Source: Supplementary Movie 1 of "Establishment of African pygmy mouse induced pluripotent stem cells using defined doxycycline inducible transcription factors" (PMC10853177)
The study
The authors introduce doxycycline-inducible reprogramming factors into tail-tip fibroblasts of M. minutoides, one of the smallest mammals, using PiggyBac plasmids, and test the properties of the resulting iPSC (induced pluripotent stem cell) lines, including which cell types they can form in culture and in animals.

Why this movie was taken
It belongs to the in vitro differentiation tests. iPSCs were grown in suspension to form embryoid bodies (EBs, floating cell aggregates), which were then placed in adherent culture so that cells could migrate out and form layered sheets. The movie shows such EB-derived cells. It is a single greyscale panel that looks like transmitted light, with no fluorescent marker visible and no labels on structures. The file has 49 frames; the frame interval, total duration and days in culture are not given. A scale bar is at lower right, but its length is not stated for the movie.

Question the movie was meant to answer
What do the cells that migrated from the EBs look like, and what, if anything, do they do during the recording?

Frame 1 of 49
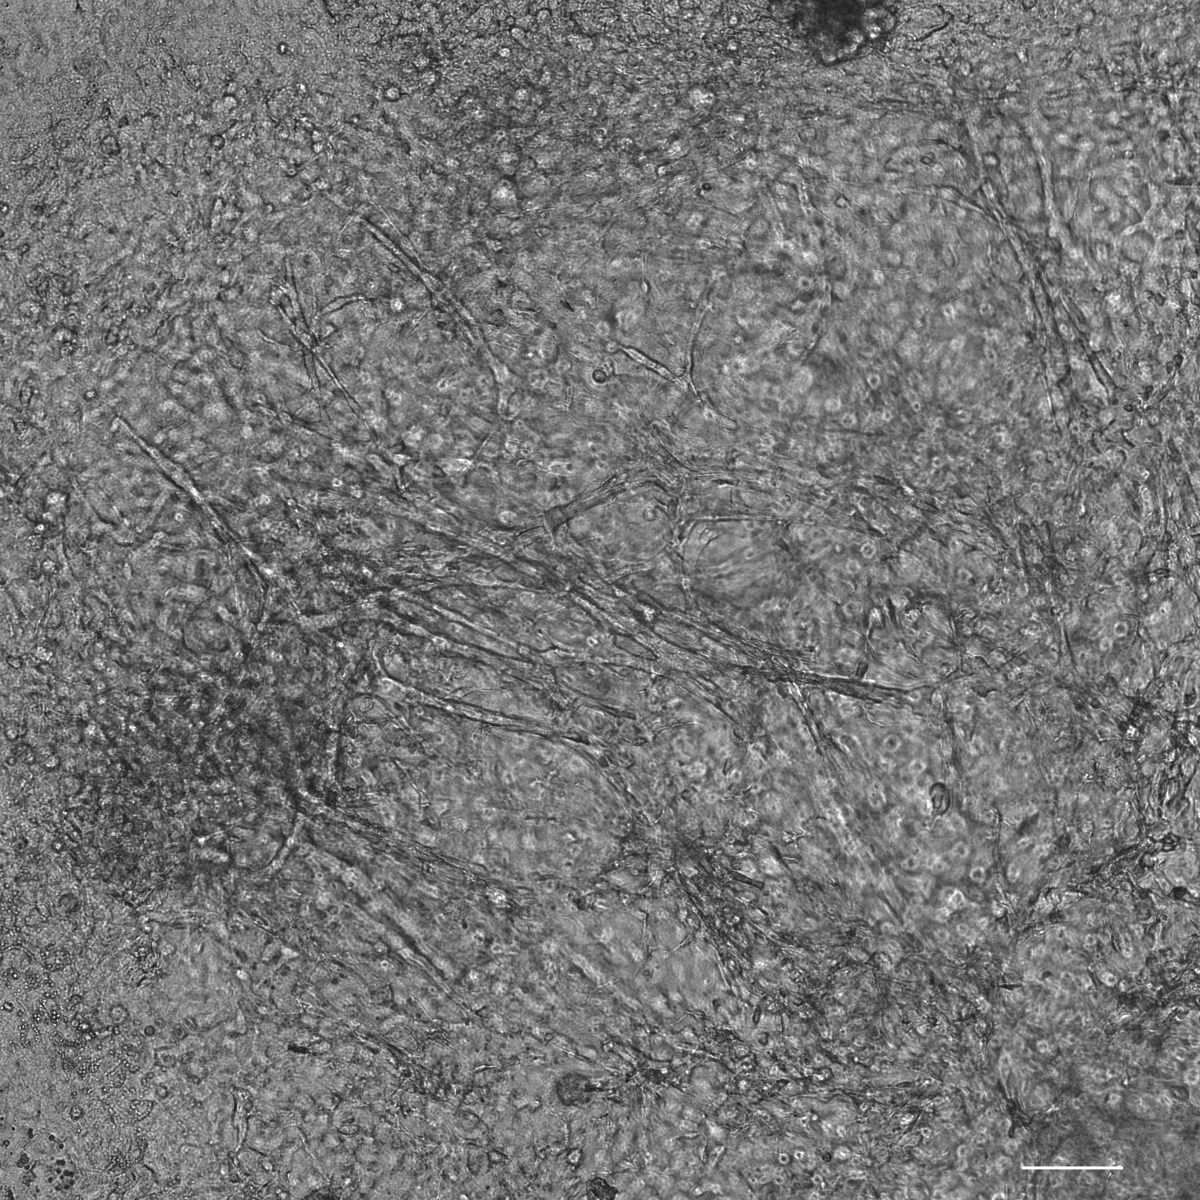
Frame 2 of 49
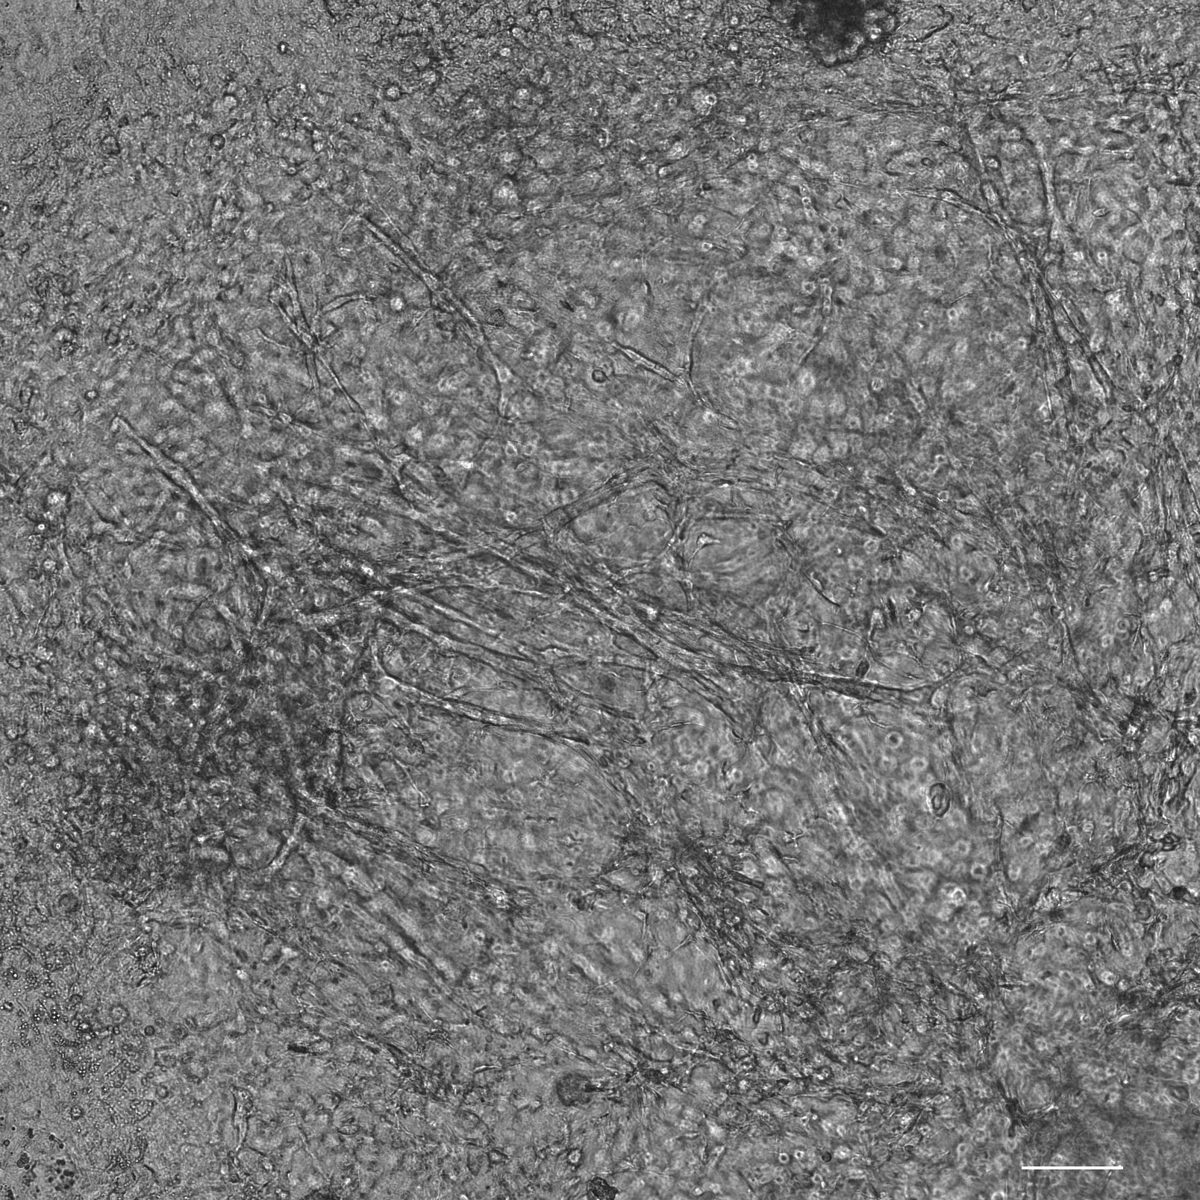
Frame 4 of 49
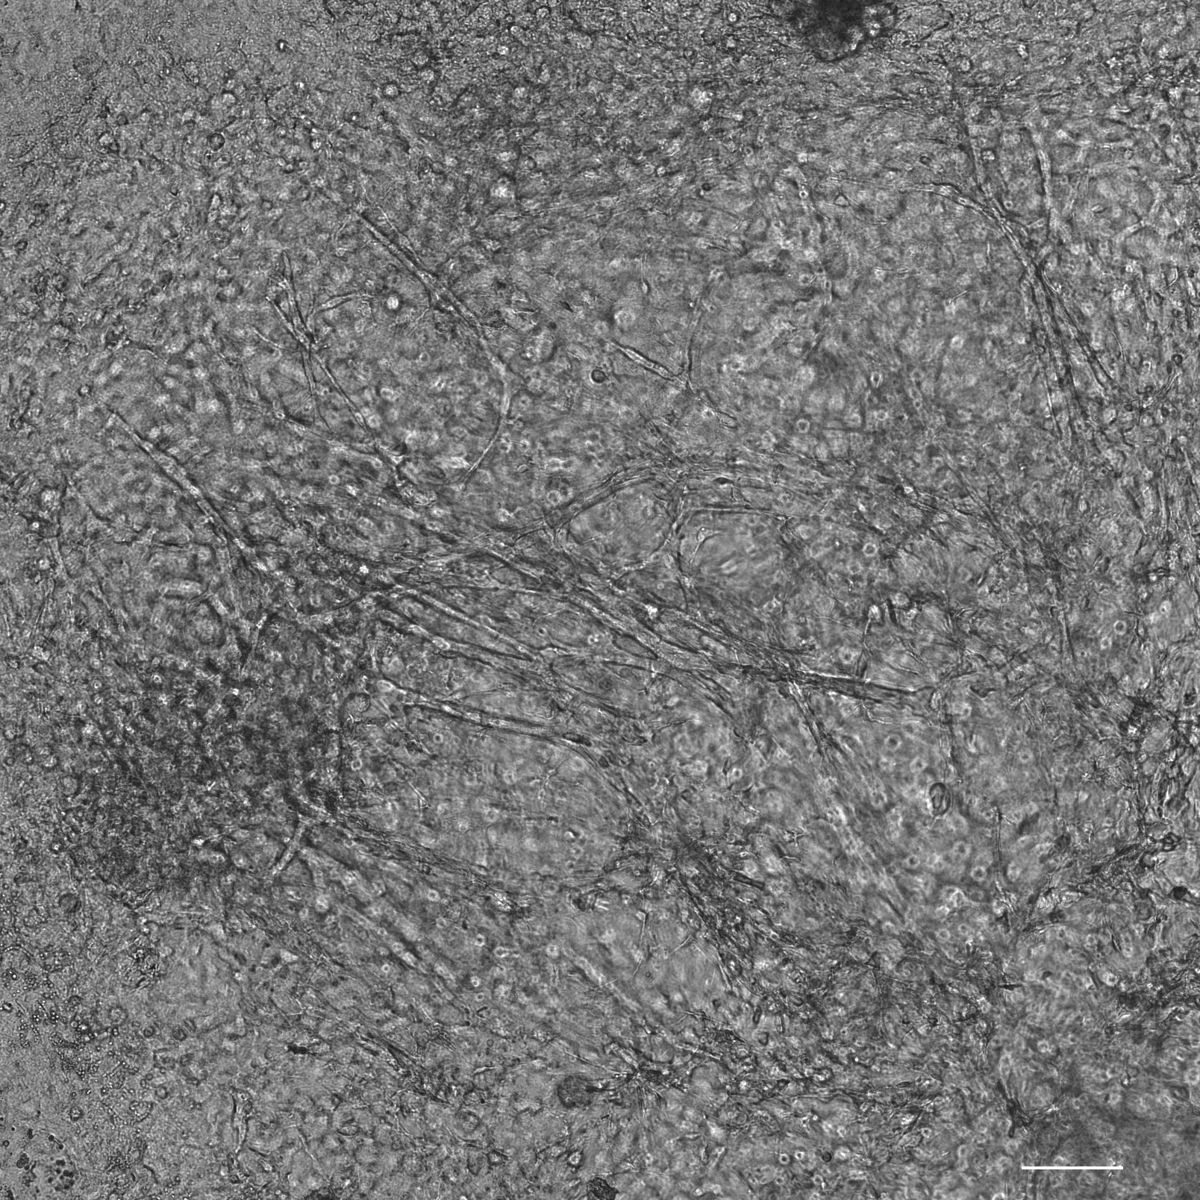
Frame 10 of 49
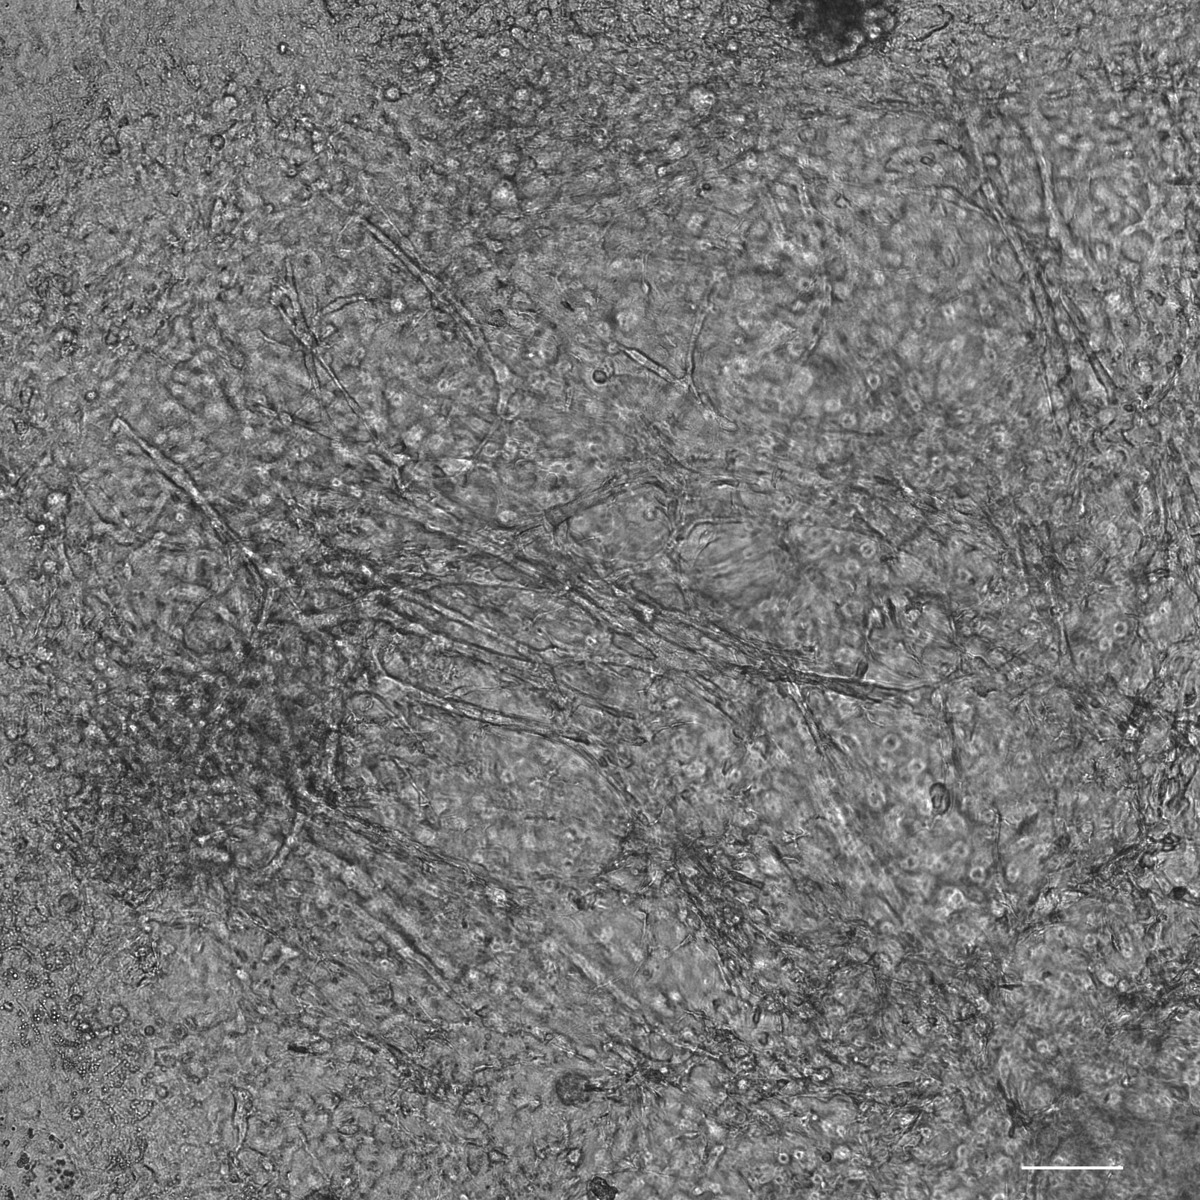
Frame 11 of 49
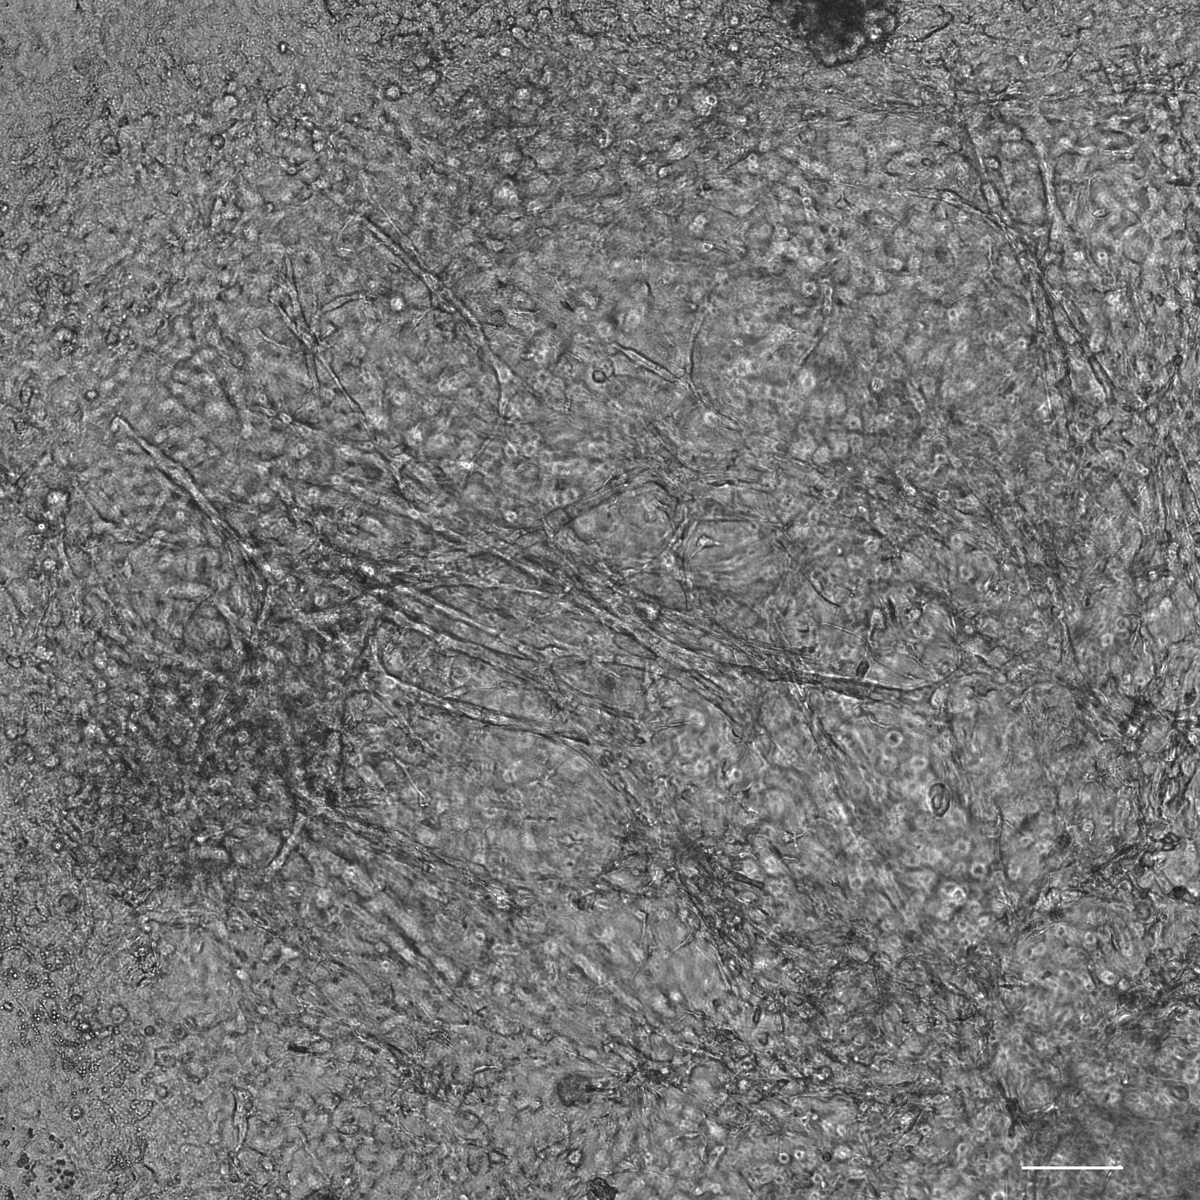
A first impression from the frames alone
Beat interval shortens smoothly, then lengthens, while release time stays about the same. Seen: pulls at frames 10, 18, 25, 31, 38 and 46, plus a drawn-in frame 1 that matches frame 10. The gaps are about 9, 8, 7, 6.5, 7 and 7.5 frames, while release near the mass takes about three frames each time. Inference: mainly the rest phase varies, so the trigger changes rate and the contractile machinery does not. The gaps change gradually and reverse once, which looks more like slow modulation of a pacemaker than random jitter. Possible causes are warming then cooling after the dish was moved, slow calcium-store loading, or competition between two pacing sites. Uneven frame timing or aliasing of a faster beat should usually stretch the release too. Six gaps at whole-frame resolution cannot separate drift from chance.

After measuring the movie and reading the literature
Beating pygmy mouse heart tissue drifts in rate
In one short movie of beating heart-like tissue grown from African pygmy mouse stem cells, the gap between beats shrinks over the first five of seven beats and then grows again, with nearly all the change in the pause between beats, which resembles rate wander already measured in other stem-cell heart cultures.

The cause of the drift cannot be tested: there are no timestamps, no temperature, no voltage or calcium signal and no second movie. What can be tested is whether the beat interval really shortens and then lengthens while release stays about the same.

It does, in this one field. A dark mass and its strands at left and a sheet at upper right pull in seven times in 49 frames. A shared-waveform fit to whole-field motion gives six intervals of 8.96, 7.93, 6.92, 6.66, 6.97 and 7.38 frames, with bootstrap errors up to 0.03 frame. All four regions fitted separately show the same fall and rise, and raw frame matching gives the same lags for several pairs. With each beat measured from its own baseline, the mass stays above half-height for 2.55-2.67 frames over beats 2-7, while the pause falls from 6.2 to 4.0 frames and recovers to 4.8. The main fall of release takes 1.20-1.35 frames in 18 of 18 measurements from beats 2-7.

Some measurements go the other way. Beat 1 releases more slowly (1.42-1.55 frames), one region shortens steadily, and the best stretch exponent on the following interval is about 0.375 rather than zero. A fixed baseline makes beats seem to widen, but this largely vanishes with per-beat baselines. So 'about the same' holds and 'unchanged' does not. Stretching in proportion to the interval is rejected, and synthetic data show the test would have seen it. This counts against aliasing and a changing frame rate; frames lost only during the pause are not strictly excluded.

The smooth shape is only suggestive: permutation p = 0.022, and 4.4% of random orderings fall then rise, both judged after seeing the data. No switch of leading region was detected. The left mass is ahead in 6 of 6 visible onsets and by the same amount in two matched-phase pairs covering four beats, though onset maps hinted at a change and small delay shifts fit the data. The resting position creeps by about a tenth of a stroke, cause unknown.

The paper reports self-beating, Tnnt2-positive cells; I found no timing measurement in its relevant text, Fig. 4 or supplements. The nearest known result is human iPSC cardiomyocyte aggregates, whose successive intervals correlate with median r 0.85, against 0.72 from five pairs here. The observation is real; the best reading is ordinary rate wander carried by the pause, and a distinct slow pacemaker modulation is not shown.

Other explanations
1. Uneven or dropped frames (~8%). No timestamps, so not strictly excluded. For: beat phases of the first four beats are close (0.74, 0.70, 0.63, 0.55), so three of six gaps are nearly whole frames, as drops would give. Against: drops would have to fall only in the still pause, since release frames match across beats; the later intervals differ by fractions of a frame; a changing frame rate would stretch release too.

2. Aliasing of a faster beat (<3%). It should stretch the whole apparent waveform with interval; rejected.

3. Switch between pacing sites (~7%). In 6 of 6 beats with a visible onset the left mass is further drawn in than the upper right at the upstroke frame. At near-equal sampling phase the lead is the same in both pairs available: frames 24/45 (beats 4, 7), mass 0.25/0.26, upper right -0.01/-0.01; frames 31/38 (beats 5, 6), 0.56/0.58 and 0.06/0.06. These pairs cover 4 of 7 beats. Against my reading: onset maps show a larger lag in beats 5-6 (map correlation with beat 2 falls to 0.85), most simply a sampling-phase effect of whole-frame onsets, and region fits allow a delay change up to about 0.2-0.3 frame over the movie. A site outside the field is not excluded.

4. Temperature change after moving the dish. Temperature sets rate in hiPSC cardiomyocytes (PMC10098744). Untested.

5. Calcium loading, stretch feedback or light used for GFP imaging. Untested; the rest-position creep fits raised tone or passive creep equally.

6. Chance ordering of independent intervals: permutation 2-4%, post hoc.

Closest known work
Nearest: PMC6403385 (opened), hiPSC cardiomyocyte aggregates: successive intervals strongly correlated (median r 0.85), field potential durations less so. Same: smooth interval wandering, beat duration following different rules. Differs: human, electrical, long recordings. Left as new: only the species and the mechanical readout of one seven-beat clip.
PMC6773847 (opened): beat rate variability in human ESC/iPSC embryoid bodies; it cites the same group's murine ESC study (2016) and Mandel 2012, neither read (PMC3697086 not available).
PMC7511828 (opened): paced hiPSC sheets; contraction-relaxation duration shortens as rate rises. Here any shortening is slight. Differs: paced, human.
PMC5968354 (opened): video of mouse sinoatrial tissue, intervals and strength per beat; different tissue.
PMC8178324 (opened): interval fluctuation in mouse primary and hES cardiomyocyte clusters.
PMC8920264 (opened): leading-site shifts in 2D cultures; none detected here.
PMC10098744 (opened): rate rises with temperature.
PMC8633008 (opened): video metrics of mouse EBs.
One search for M. minutoides heart work returned only the source paper as relevant.

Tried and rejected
Duplicate frames: no two consecutive frames identical (minimum mean difference 3.7). Beat stretching in proportion to interval: rejected, with synthetic control. Beat widening over time: apparent with a fixed baseline, largely gone with per-beat baselines. Switch of leading site: hinted by onset maps, not supported by two matched-phase pairs. Stage drift as the cause of the rest shift: disfavoured at frames 36-43 because the map resembles contraction; frame 29 has a separate local shift at lower right. Rate-dependent stroke: net amplitude varies by about 10% with no consistent direction across three regions. Rate in Hz is not recoverable.

